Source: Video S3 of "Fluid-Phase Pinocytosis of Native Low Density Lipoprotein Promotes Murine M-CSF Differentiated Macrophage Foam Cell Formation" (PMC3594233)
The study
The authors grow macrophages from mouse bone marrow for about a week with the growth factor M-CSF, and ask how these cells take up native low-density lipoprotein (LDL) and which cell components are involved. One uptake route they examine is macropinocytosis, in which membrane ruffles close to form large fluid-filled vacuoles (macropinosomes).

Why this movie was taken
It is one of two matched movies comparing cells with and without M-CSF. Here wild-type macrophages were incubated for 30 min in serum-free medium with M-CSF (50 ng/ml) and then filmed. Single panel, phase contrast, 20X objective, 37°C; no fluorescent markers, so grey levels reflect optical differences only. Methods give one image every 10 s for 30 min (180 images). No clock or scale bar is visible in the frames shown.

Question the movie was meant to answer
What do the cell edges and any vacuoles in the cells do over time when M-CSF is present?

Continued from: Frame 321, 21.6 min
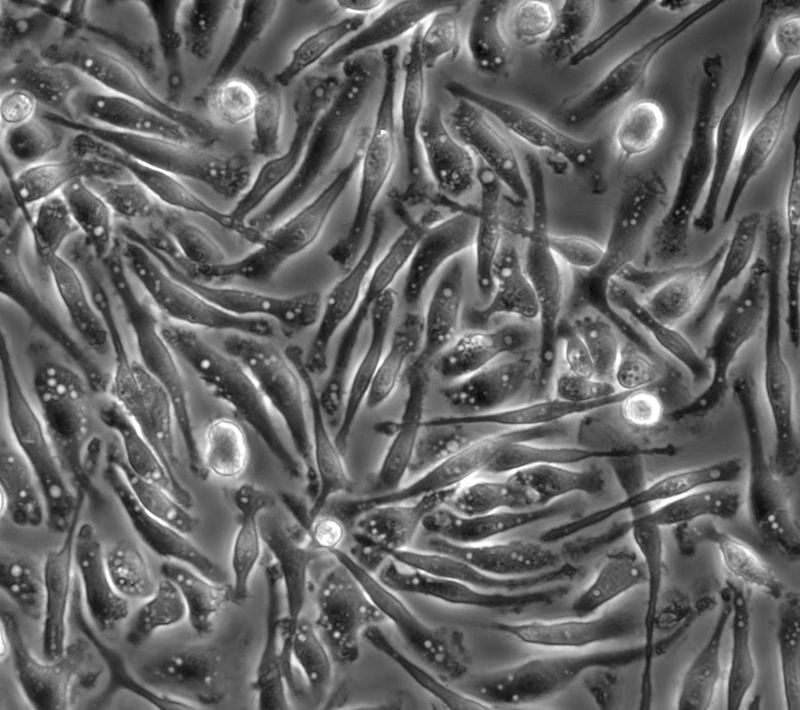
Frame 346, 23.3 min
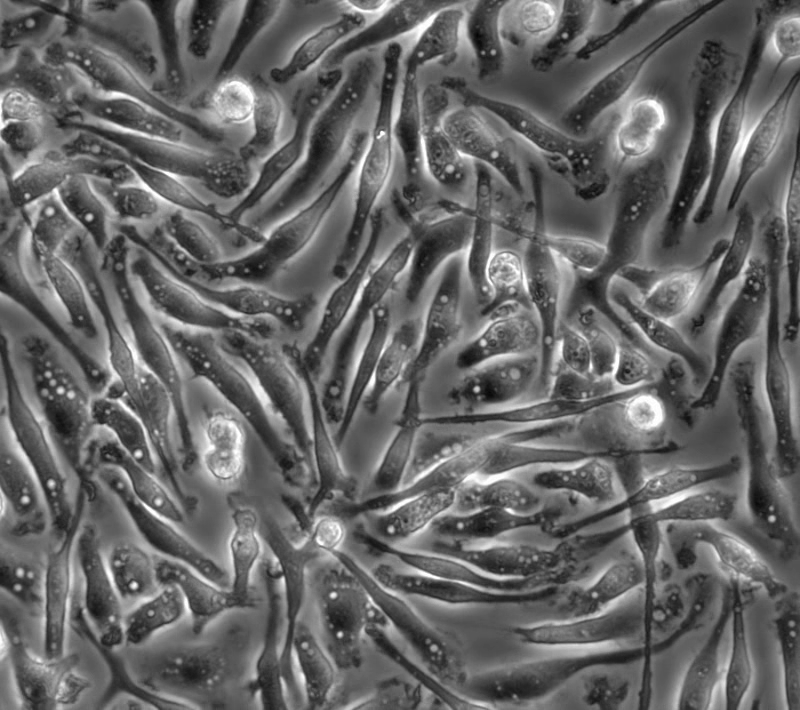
Two rounded macrophages are now dividing while their neighbours go on ruffling. One is the smooth sphere near the upper right, the other the one left of centre. The left-of-centre cell, already dented at the start of this interval, deepens its one-sided furrow. The other lengthens and narrows at its waist from about 22.0 min, and both are two-lobed by 23.3 min, as expected when an actomyosin ring drives cytokinesis; separation is not yet complete. Their roughly ten minutes of smooth rounding beforehand now reads as mitotic. M-CSF is a macrophage mitogen, but these cells probably entered the cycle during the earlier culture.

Elsewhere, ruffling again precedes vesicles. In the upper right parallel cell, one end becomes ragged and folded by 22.1-22.4 min, then holds small vesicles by 23.3 min. A cell below the centre follows the same order at its broad end. Just above it, an angular vacuolated cell packs into a granular sphere within about a minute, probably by contraction. That sphere is coarse and follows ruffling, unlike the smooth mitotic cells. Cup closure is not resolved in these examples.

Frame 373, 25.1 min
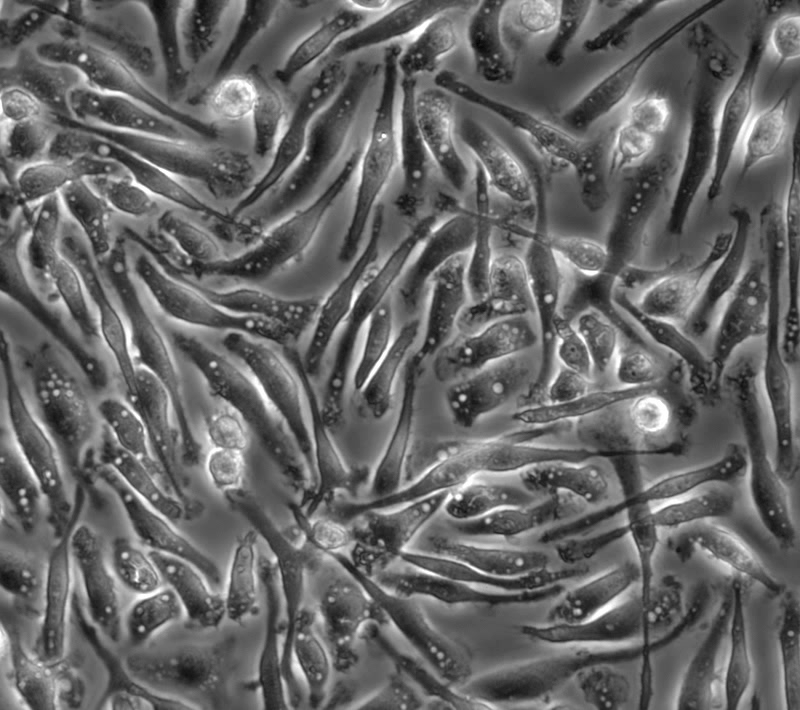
The two dividing macrophages have moved further through cytokinesis. The left-of-centre pair is now two nearly spherical daughters that still touch, and the cleft in the upper-right pair has deepened over about two minutes. This supports the earlier reading of division, although separation cannot be confirmed.

The angular cell that packed into a granular sphere respreads by about 24.1 min. It flattens and later borders dark folds, with some vesicles still inside, so compaction was again transient.

Just below, a broad vacuolated cell throws up curling folds beyond a small bright vacuole by 23.6 min, nearly forming a ring at 24.1 min. The folds draw in and break up, and by 24.7-25.1 min a row of small lucent vesicles lies around the bright vacuole. A macropinocytic cup collapsing into several small macropinosomes would look like this, though sealing is not visible. The larger, dimmer vacuole at the cell's other side persists. Above, an elongated cell's tip turns ragged from about 24.1 min and bright vesicles fill that end by 25.1 min, as uptake would predict.

A slender cell withdraws much of its long tail between 23.3 and 23.6 min, then slows, probably because an adhesion released under tension.

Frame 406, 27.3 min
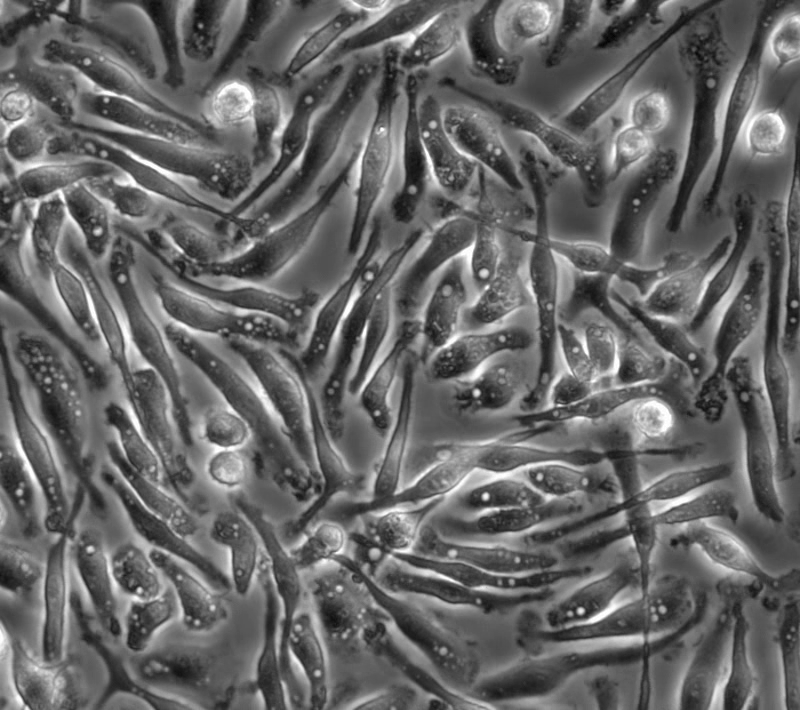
The macrophages now show vacuoles growing by fusion just behind a ruffled end. In the lowest of the vacuolated cells just right of centre, the bright vacuole that was already behind the folds lies beside one of the new small vesicles at 25.3 min. The two share an elongated outline at 25.4 min and form one larger sphere by 25.6 min. So this vacuole enlarges by merger rather than appearing from nothing, and it narrows slightly by 27.3 min, when the end is folded again. The older, dimmer vacuole loses about a third of its width between 25.1 and 26.8 min, so shrinkage and fusion proceed in one cell. In a slender cell above, a bright vacuole appears at the tip at 25.75 min, a second lies against it at 26.0 min, and they are one by 26.3 min.

Other cells continue the granular cycle. A ragged cell at the left of the parallel group compacts into a granular body by 27.3 min, while one within the group is granular at 26.6 min, then respreads with discrete vacuoles.

Both daughter pairs stay rounded, and a gap now shows between the left-of-centre daughters. Beside the upper-right pair, a tapered cell withdraws its tail and is nearly spherical by 27.3 min, probably entering mitosis.

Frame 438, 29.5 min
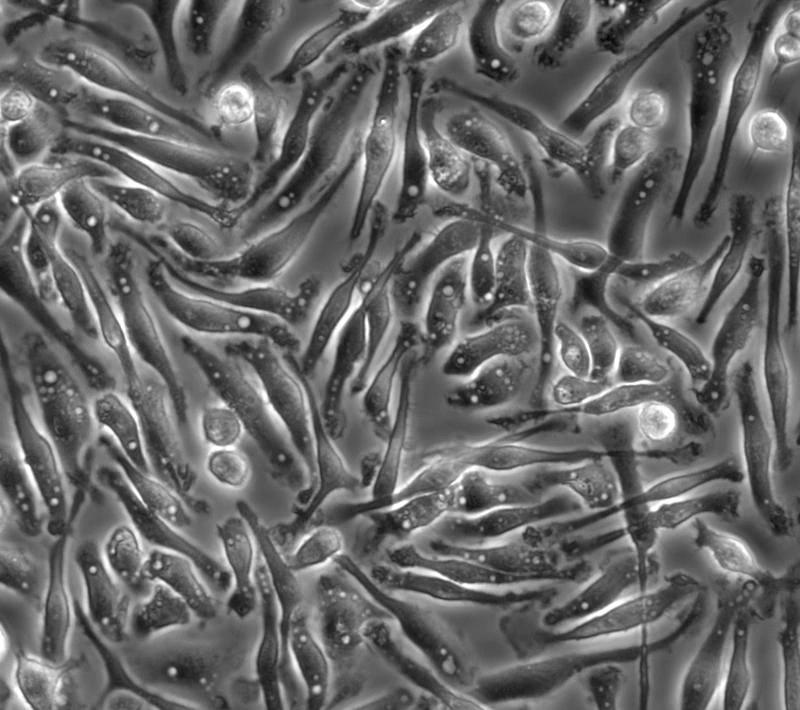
The macrophages are still ruffling and forming vacuoles as filming ends, about an hour after M-CSF was added. The lowest vacuolated cell just right of centre keeps a dark, folded end until about 28.1 min, gains small vesicles among those folds from 27.8 min and several round vacuoles there by 28.3-28.5 min, then has fewer with one dominant by 29.5 min, as new macropinosomes that fuse would produce. The upper right parallel cell broadens its ragged end from 28.4 min, and that end fills with vesicles by 29.1 min.

The granular cell at the left of the parallel group respreads by 28.0 min, revealing a bright vacuole that lasts to 28.7 min. It then folds its advancing end and fills with vesicles, and the vacuole is no longer distinguishable.

Both daughter pairs remain rounded and have not yet resumed ruffling. At the far upper corner, a rounded cell becomes two-lobed by about 28.5 min, a third division partly cut off by the field edge. The cell that rounded beside the upper-right daughters is a smooth sphere and has not divided.

Overall, macropinocytosis is well supported: ruffles have curled into closed rings that became vacuoles, and vacuoles have merged. LDL uptake was not imaged, and M-CSF dependence needs the matched movie.

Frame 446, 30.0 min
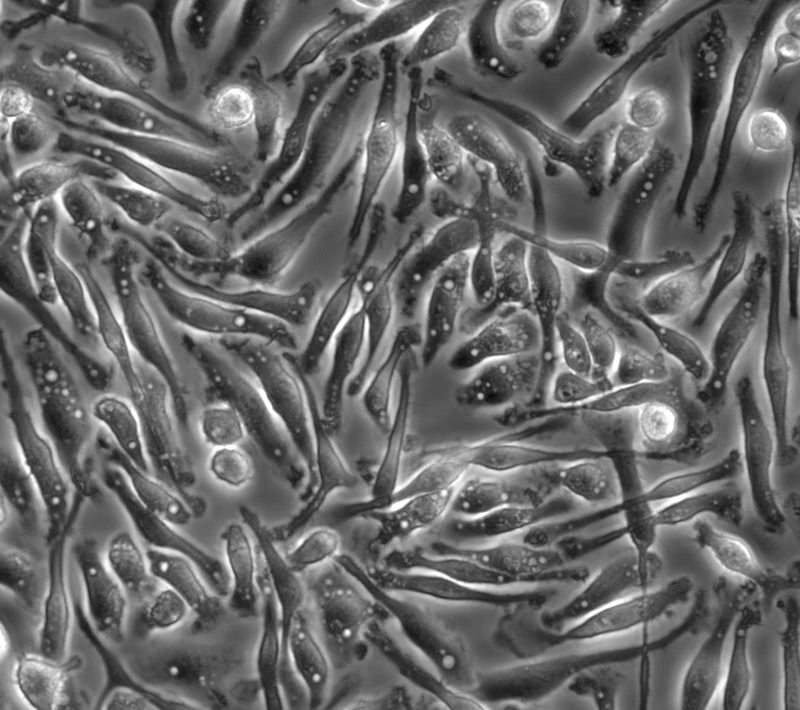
The macrophages are still cycling between ruffled, vesicle-filled and compact states in the last half minute, with no sign that the response is fading: round lucent vacuoles remain about as numerous as at the start. At the right of the parallel group, a spread granular cell draws in to a smooth oval that keeps several round vacuoles, and near the lower left a dark, angular vacuolated cell rounds up similarly. Both probably contract through actomyosin, and their vacuoles survive it.

In the upper of two curved cells just right of centre, the broad end goes from separate small vesicles to a bright, folded texture by 29.8-30.0 min. Here vesicles are present before the folding, so new dorsal ruffles may contribute to the granular look.

The cell at the left of the parallel group extends its leading end, where a bright vacuole stands out from about 29.7 min. Fusion, or the earlier vacuole becoming visible again, could explain it.

The left-of-centre daughters stay rounded and close together. No further cup closure is resolved in this short interval.

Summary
M-CSF, acting through CSF1R, is known to drive the actin assembly that raises macrophage ruffles. Ruffles that seal trap fluid in macropinosomes, which then fuse or shrink, and native LDL could enter dissolved in that fluid. These macrophages ruffled and carried vacuoles from 0.0 min, after 30 min with M-CSF, and continued to 30.0 min without obvious decline. Individual cells, out of step with each other, folded their margins, filled with small vesicles, often compacted and then respread within minutes. At 4.2-5.1 min a fold curled into a closed ring that became a vacuole, and at 19.6-20.7 min an arched fold enclosed a space that became one. Touching vacuoles merged at 3.5-3.8, 7.9-8.2, 10.8-11.5, 15.8-16.2 and 25.3-25.6 min. Large vacuoles then typically narrowed by a fifth to a third over a few minutes. Contraction probably caused much of the compaction. Meanwhile two cells rounded smoothly and became two-lobed by 23.3 min, and a third at the field edge followed by about 28.5 min, as expected of division.

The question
With M-CSF present, cell edges ruffle repeatedly and vacuoles appear, fuse, persist and shrink throughout the 30 min. The movie answers this descriptive question clearly and supports macropinocytosis directly: the best closure is 4.2-5.1 min, and the best mergers are 10.8-11.5 and 25.3-25.6 min. The final membrane sealing is inferred, because phase contrast cannot resolve it. The order also varied: vesicles and compaction coincided at 18.5-18.8 min. Phase contrast cannot show LDL or fluid entry. In the matched movie without M-CSF, edges still move, but the field holds roughly a quarter as many small vacuole-like spots. It also has fewer cells and different contrast, so that comparison supports M-CSF dependence without measuring it.

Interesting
1. Single cells repeat the granular, compact and spread states within minutes (17.9-21.6 min). Actin protrusion and actomyosin contraction may alternate under feedback. I am confident of the recurrence, but not of any regular rhythm or cause. Track single cells with actin and myosin reporters, then inhibit ROCK or PI3K.

2. Vacuoles start shrinking at different times: one narrowed soon after its fusion at 3.7 min, while another held its width from 8.6 to 10.3 min before narrowing. The delay may depend on when ion channels that drive osmotic shrinkage (PMC9203271) become active, or on further fusion. My confidence is moderate, since focus affects apparent width. Follow a dextran pulse with Rab5, Rab7 and LAMP1 markers in 3D, and block sodium or chloride exit.

3. The dividing cells had lost their tails and obvious ruffles by the time they were round, about ten minutes before furrowing in the left-of-centre cell, and their daughters had not ruffled again by 30.0 min. Mitosis may suspend macropinocytosis. My confidence is high for division but low to moderate for suspension, because bright halos hide the edges. Compare dextran uptake in mitotic and interphase cells with M-CSF, using a DNA marker.

